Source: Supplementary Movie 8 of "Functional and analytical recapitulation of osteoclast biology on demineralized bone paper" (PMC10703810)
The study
The authors use thin slices of demineralized cow bone (demineralized bone paper, DBP) as a culture surface. Mouse osteoblasts deposit mineral on it, and mouse bone marrow monocytes on it can be induced to become osteoclasts, the cells that resorb bone.

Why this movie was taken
It compares osteoclasts cultured without and with osteoblasts. Left ("OC only"): monocytes alone on DBP that osteoblasts had remineralized and that was then stripped of cells, given RANKL and M-CSF. Right ("Coculture"): monocytes with living osteoblasts on DBP, given vitamin D3 and prostaglandin E2. Green is calcein, which binds mineral; the authors read local loss of green as resorbed mineral. Monocytes in this study often carry eGFP, so some green may be cells; this is not stated for this movie. Live fluorescence time-lapse, 10× objective. Scale bars 200 µm. Each panel has its own clock: left 0 to 42.56 hours, right 0 to 135.08 (unit not printed, presumably hours), so the panels should not be matched frame by frame. Frame interval not stated.

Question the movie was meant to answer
How does the green mineral signal change over time in each culture, and do the two differ?

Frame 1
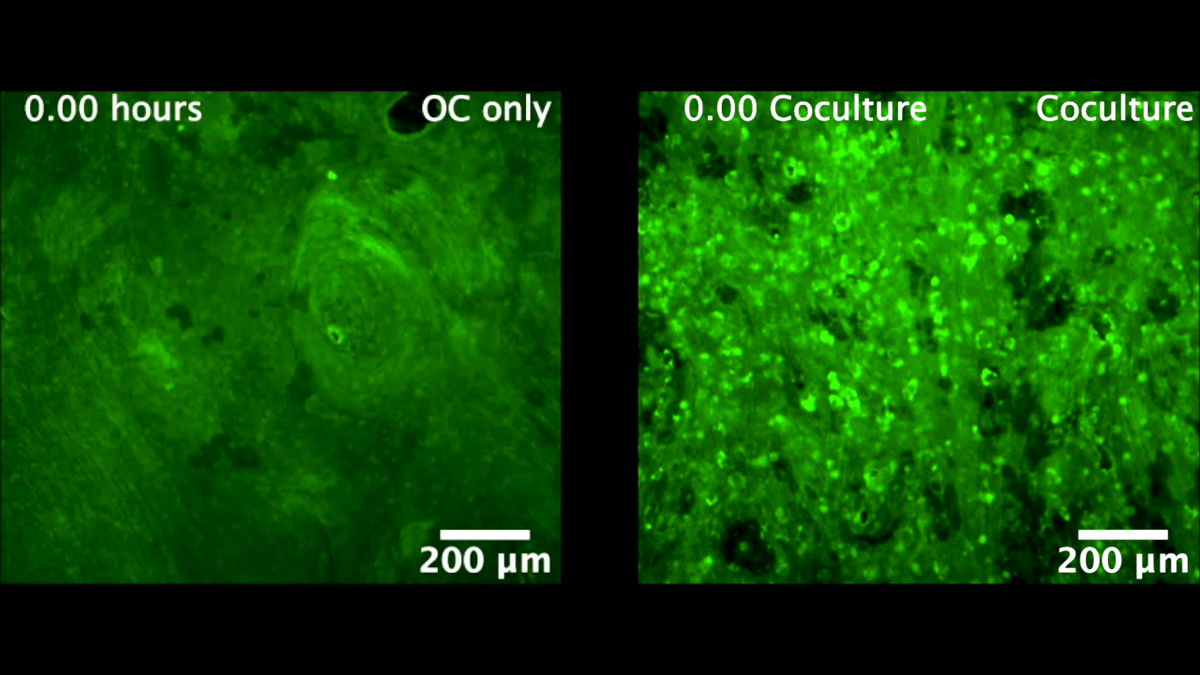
Bone is remodelled by two partners: osteoblasts, which lay down mineral on collagen, and osteoclasts, which remove it. Osteoclasts arise when monocytes, kept alive by M-CSF and driven by RANKL, fuse into multinucleated cells. In other systems these seal onto bone, pump out acid to dissolve mineral, and release cathepsin K to digest the collagen. On the left, both factors are supplied to monocytes on a cell-free remineralized surface. In the coculture, vitamin D3 and prostaglandin E2 should make living osteoblasts supply RANKL themselves, while those osteoblasts could also add mineral. The test is whether calcein-labelled mineral is lost differently in the two settings.

At the start, mineral still covers most of the OC-only surface and follows the original bone architecture: concentric lamellae surround a small, bright-rimmed opening, probably an osteon and its central canal. The few dark patches may be unmineralized areas, vascular spaces or earlier resorption; one frame cannot say. The coculture carries a patchier mineral layer with larger dark gaps, crowded with bright round bodies and rings roughly 15–40 µm across. These are probably cells, either eGFP monocytes or calcein-loaded cells, though some could be mineral deposits, so its brightness cannot be read as mineral alone. No osteoclast is identifiable yet.

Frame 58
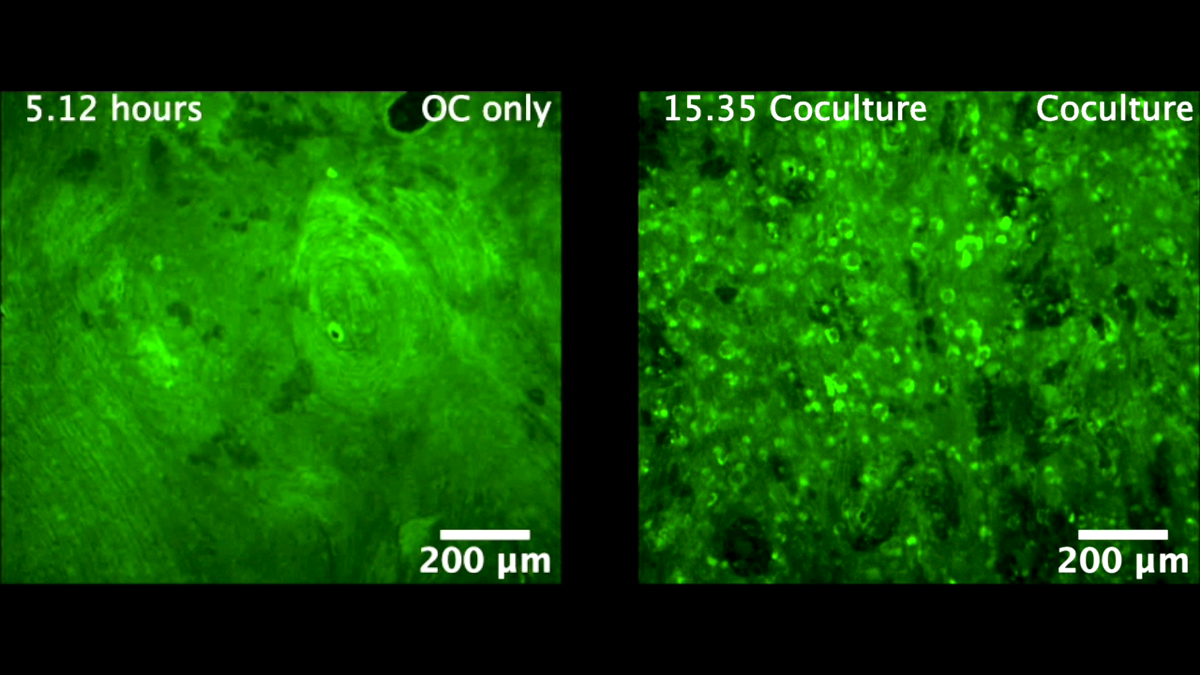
On the OC-only surface, resorption has begun, in small spots. A dark patch near the upper edge falls from about level with its surroundings to roughly 60% of them and widens, and a gap beside the osteon enlarges, while the lamellae and central canal stay intact. Across the field about 0.02 mm² loses its mineral signal and almost none gains it, so a change of focus cannot explain the loss. Early osteoclasts acidifying mineral beneath them would produce such local patches. The mineral signal meanwhile brightens almost everywhere. With no osteoblasts to add mineral, this is probably a change in focus, illumination or calcein binding.

In the coculture, many bright bodies and rings change position and grouping over 15 hours, which supports reading them as cells rather than fixed deposits. Some gather into tight clusters, which could precede fusion, but no fusion is resolved. The layer beneath dims smoothly over the whole field, as fading would, and some gaps shift or become partly covered, so resorption is not yet established here.

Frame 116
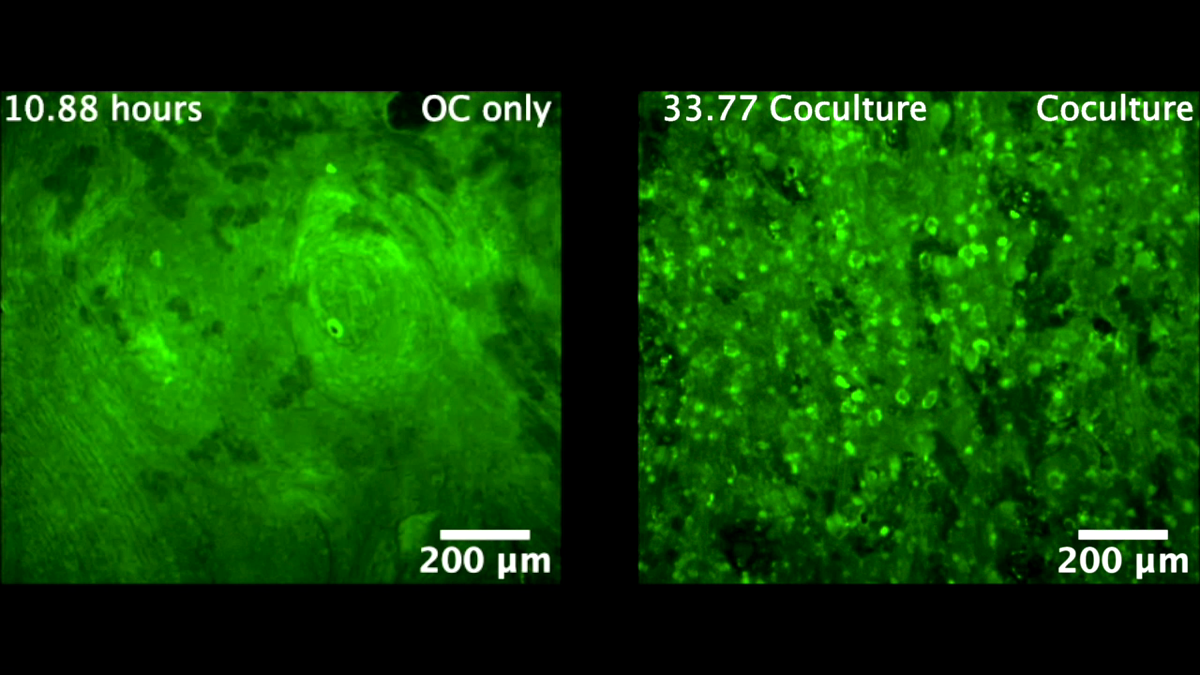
Osteoclasts are now very probably resorbing the OC-only surface, clearing mineral at about 0.011 mm² per hour. It disappears in lobed patches tens of micrometres across, about the footprint of an osteoclast. They spread and join along the upper part of the field, and new ones open above the osteon and toward its outer side. Because neighbouring mineral stays bright, general fading cannot explain this, and acid release beneath individual cells probably does. Several older gaps near the osteon barely grow, perhaps because their cells have moved on or were never there. None visibly shrinks, as expected without osteoblasts.

In the coculture, resorption is now probable too. Low in the field, an older dark patch grows upward from about 24 hours into the curved start of an arc, losing nearly half its relative signal by 28 hours and staying dark to 34 hours. A pale, smooth body about 40 µm across sits at its advancing end, where a resorbing osteoclast would be, though no nuclei are visible. Between about 24 and 31 hours, a narrow central gap also gains a side arm and becomes hook-shaped. The large gap at the lower edge looks smaller, probably because cells cover it. One cell cluster compacts, then separates into distinct bodies again, which argues against lasting fusion there.

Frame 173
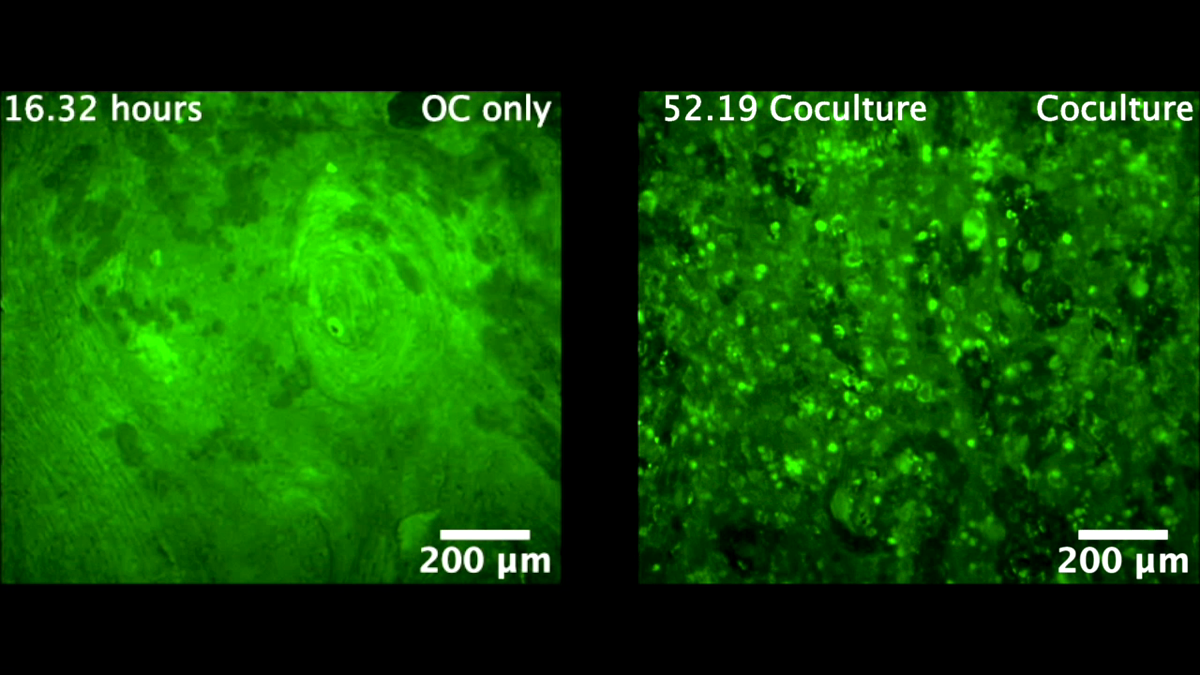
Osteoclasts keep resorbing the OC-only surface at much the same rate, opening new pits as well as enlarging old ones. A patch opens in the osteon's outer lamellae, and another in previously intact mineral on the far side of the field. The cluster between them and the gaps at the field edges extend, but the central canal stays intact. The general brightening near the end lifts pits and intact areas alike, so it is not mineral gain.

In the coculture, dark tracks now lengthen in definite directions, which makes osteoclastic resorption the best explanation. The low arc curves over its top between about 37 and 49 hours, and the pale body at its tip shifts along with it. The hook gains a second limb from about 43 hours. At the inner edge of the field, where mineral had been intact, a dark trench opens from about 34 hours and drops to half its relative signal by 43 hours, then stays there. Cells cross these tracks but the dark ground returns behind them.

Monocytes may also be fusing. Several bright bodies beside the large upper gap draw together from about 37 to 43 hours into one mass roughly 50–80 µm long, which holds together to 52 hours, though without visible membranes or nuclei an aggregate remains possible. Another large, pale, rounded body emerges low in the field from about 46 hours, with a dark band beside it.

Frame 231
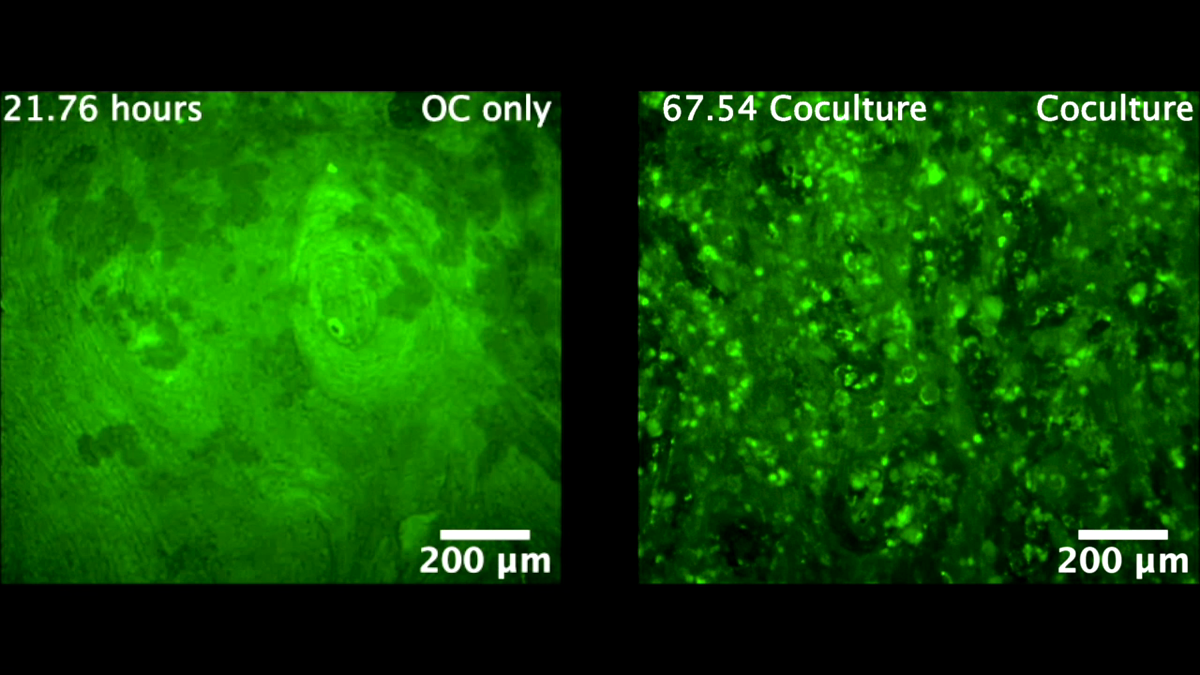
Osteoclasts on the OC-only surface keep removing mineral mainly by extending existing pits sideways. The pit in the osteon's outer lamellae grows about fourfold, to roughly 10,000 µm² and 120–150 µm across, and advances toward the central canal, which is still intact. The pit in the far-side mineral gains lobes, and a third eats into what had been the brightest mineral beside the older cluster. Such lobed growth over about five hours fits osteoclasts dissolving mineral, shifting and attacking the adjacent edge. The cells themselves are unseen, so one moving cell and several neighbours look alike.

In the coculture, the inner-edge trench lengthens diagonally into intact mineral, its front covering about 80 µm since the mid-40s of the clock. By 61 hours a smooth, pale body lies beside its leading end, as an osteoclast digging a trench would. The possible fusion product beside the upper gap loosens, dims and shrinks by 67 hours, so a temporary aggregate now seems likelier, though an osteoclast splitting or dying could look similar. The pale body low in the field gives way to a crowd of small bright bodies, while the low arc persists. Dark gaps near the centre lengthen and partly connect, consistent with resorption.

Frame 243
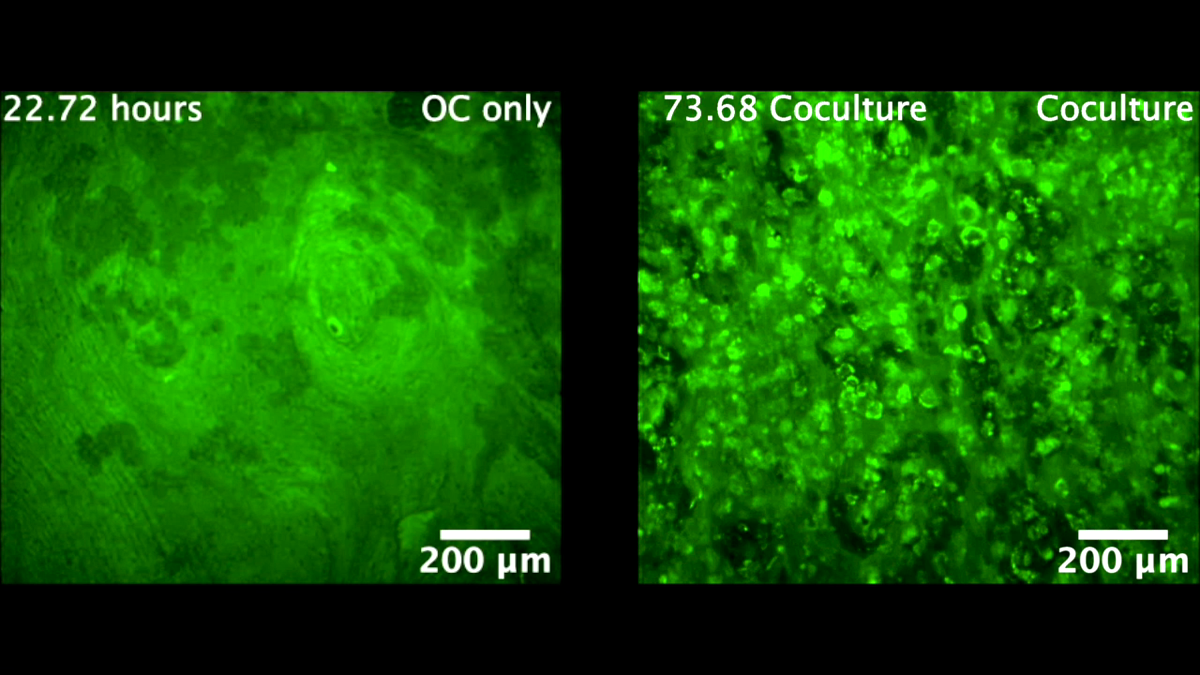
In the coculture, the mineral layer and the cells both brighten sharply within a single step of about three hours, after little change up to 70.6 hours. The signal had faded smoothly by about 30% since the start and now returns to its first level. Osteoblasts are unlikely to mineralize the whole field that fast, and the cell bodies brighten too, so fresh calcein at a medium change, or a shift in focus or exposure, is more likely. Whole-field dimming is therefore no evidence of resorption, but the local tracks are: the low arc, the central gaps and much of the inner-edge trench stay dark. A smooth, grey body roughly 65–80 µm across covers the trench's leading end, a plausible osteoclast on its track. Many other cells now show as crisp, well-separated rings about 20–40 µm across.

On the OC-only surface, osteoclasts move fast through the osteon. In about an hour the pit's inner edge advances roughly 30 µm toward the central canal, which is still intact. Elsewhere they thin the bright remnant in the older cluster.

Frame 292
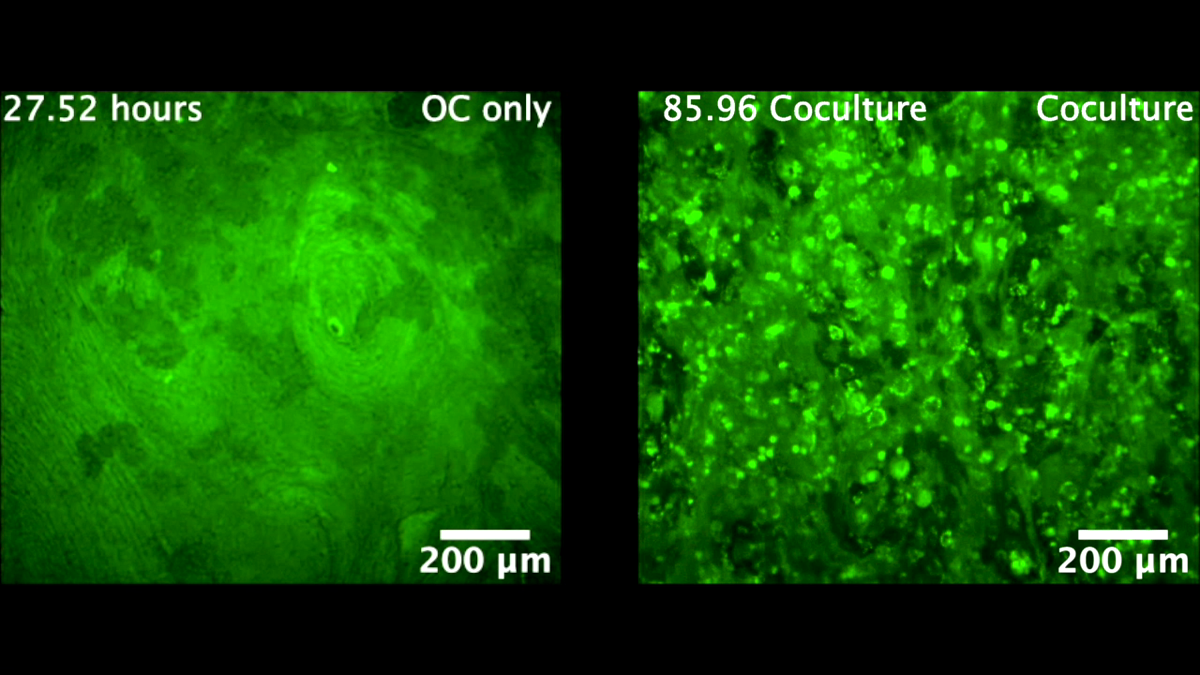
Osteoclasts on the OC-only surface now finish their work inside the osteon. The pit's dark tongue, following the curve of the lamellae, reaches the side of the central canal by about 23.5 hours, a front speed near 30 µm per hour over the last few hours, and then mainly broadens. The canal's bright rim is still intact. Probably an osteoclast is moving along the pit's edge and dissolving mineral as it goes. In the older cluster the bright remnant is largely consumed and its pits merge. The far-side pit hardly grows, and the whole field's loss rate falls to less than half of what it was.

In the coculture, the inner-edge trench reaches and absorbs a small older gap by about 77 hours, and the whole end is dark by 80 hours. It is now roughly 250 µm long, and its front has averaged about 4–5 µm per hour, comparable with trenches dug by human osteoclasts on bone slices, 2–4 µm per hour [PMC5482982]. Nearer the centre the layer becomes streaky, with taut-looking strands that may be stretched by osteoblasts, beside gaps that stay dark. The central gap deepens. Many rings give way to smaller compact bodies, perhaps cells rounding up or a focus change. The low arc persists around two rounded bodies.

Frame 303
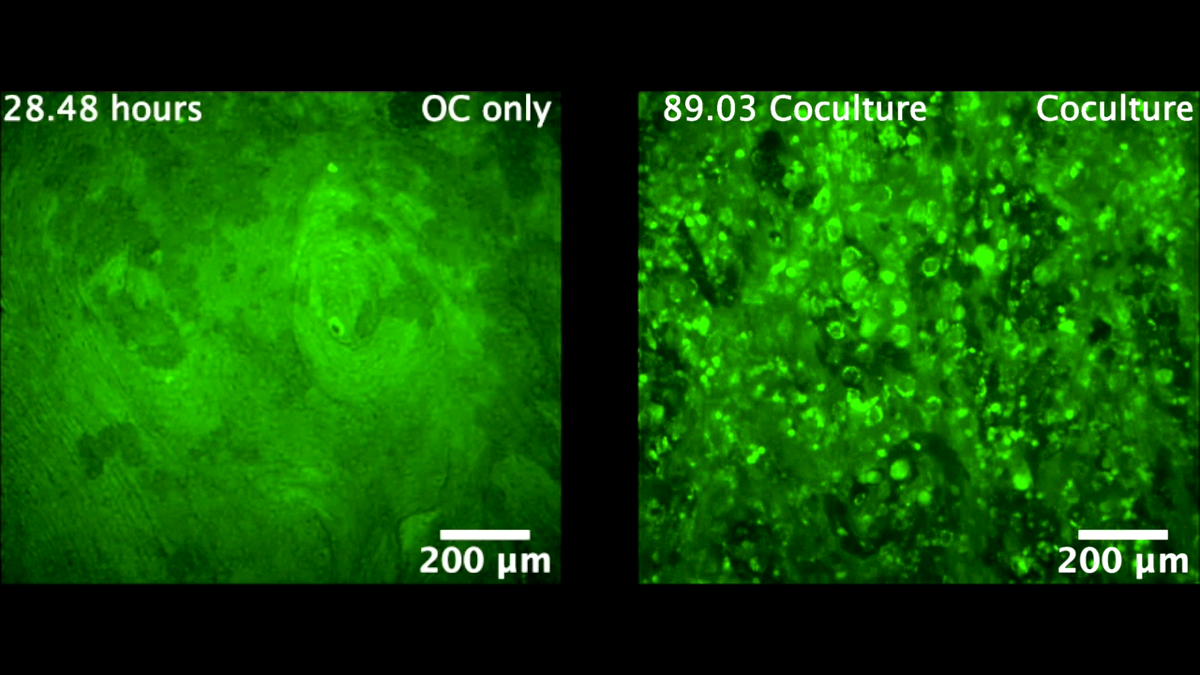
In the coculture, cells clear from the inner-edge trench, so its middle and lower part stand out again within one step of about three hours as a narrow, straight dark slit over 100 µm long. The same ground has been dark since about 50–70 hours and was only crossed by bright cells in the last few steps. An old resorption track being uncovered explains the speed better than fresh mineral loss or matrix tearing. The taut strand near the centre is gone, yet the gap beneath it remains, so pulling by that strand is not needed to keep it open. A hazy body in the upper half becomes compact and very bright, roughly 50–60 µm across. It could be fused monocytes, a tight aggregate or a rounded dying cell. The low arc stays clear around its two rounded bodies.

On the OC-only surface, one hour brings no clear advance: the osteon tongue stops short of the intact canal, so resorption is slow or paused on this timescale.

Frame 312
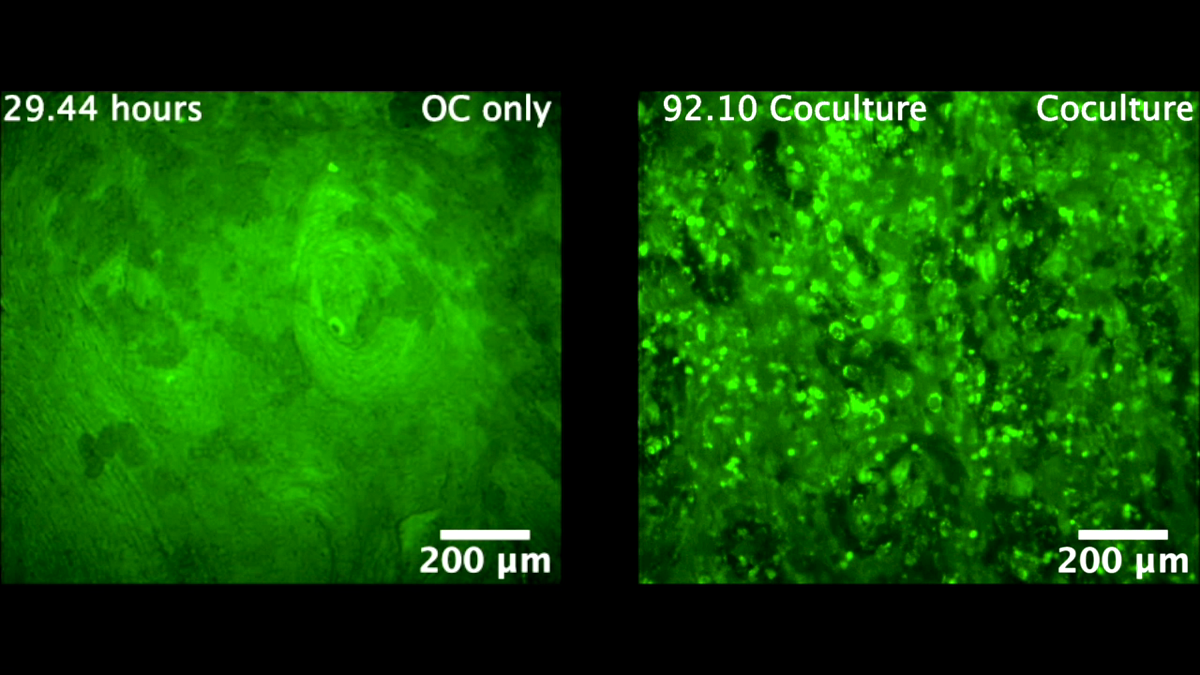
In the coculture, cells change shape within a single step of about three hours. The compact, very bright body in the upper half becomes dimmer, elongated and streaked. It may be spreading back onto the layer or coming apart, so a stable, rounded osteoclast is less likely, though a fused cell can also change shape and focus may contribute. Other pale, broad bodies appear nearby, including a roughly triangular one and a curved sheet beside the outer gap. These could be spread osteoblasts or flattened osteoclasts; no nuclei are visible to tell.

Bright cells cover the upper part of the inner-edge trench, so its outline looks broader and less regular, but its middle and end stay as dark as before. That is what cells crossing a fixed resorption track would do. The low arc also stays dark while the pale body beside it fades, so the gap outlasts its neighbour.

On the OC-only surface, osteoclasts make no clear advance over this hour, and the central canal remains intact.

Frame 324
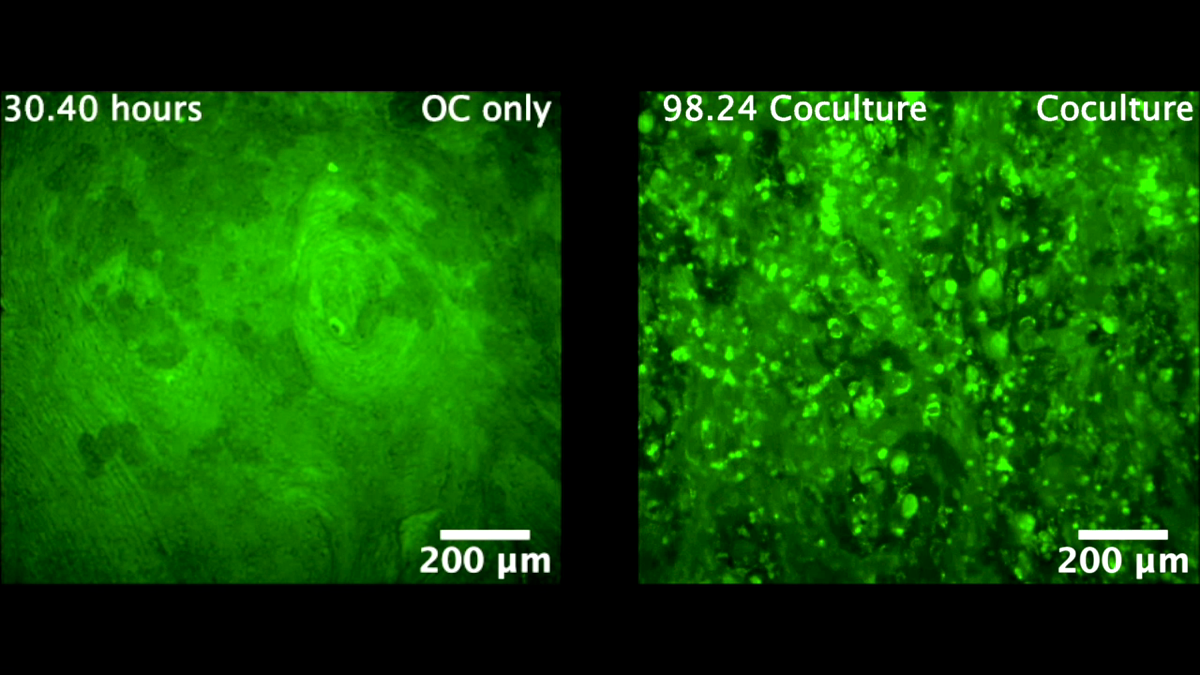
In the coculture, several larger cells round up between 92 and 98 hours, while the low arc becomes clearer. The streaked body in the upper half, possibly the one that loosened earlier, brightens by 95 hours and is a smooth oval about 50 µm long by 98, with a tapered body below it. Two pale bodies inside the arc also become compact, each roughly 40–50 µm across. Rounding after spreading fits cells releasing adhesion to move, retract or die. Fused monocytes could do this too, but without visible nuclei their size alone does not make them osteoclasts.

The arc widens into a smoother dark band as material crossing it clears. Its persistence supports a real lack of mineral, but the widening could be uncovering, matrix retraction or resorption at its edge. A crumbly cluster near the centre shrinks, again arguing against stable fusion.

On the OC-only surface, osteoclasts make no clear advance over this hour.

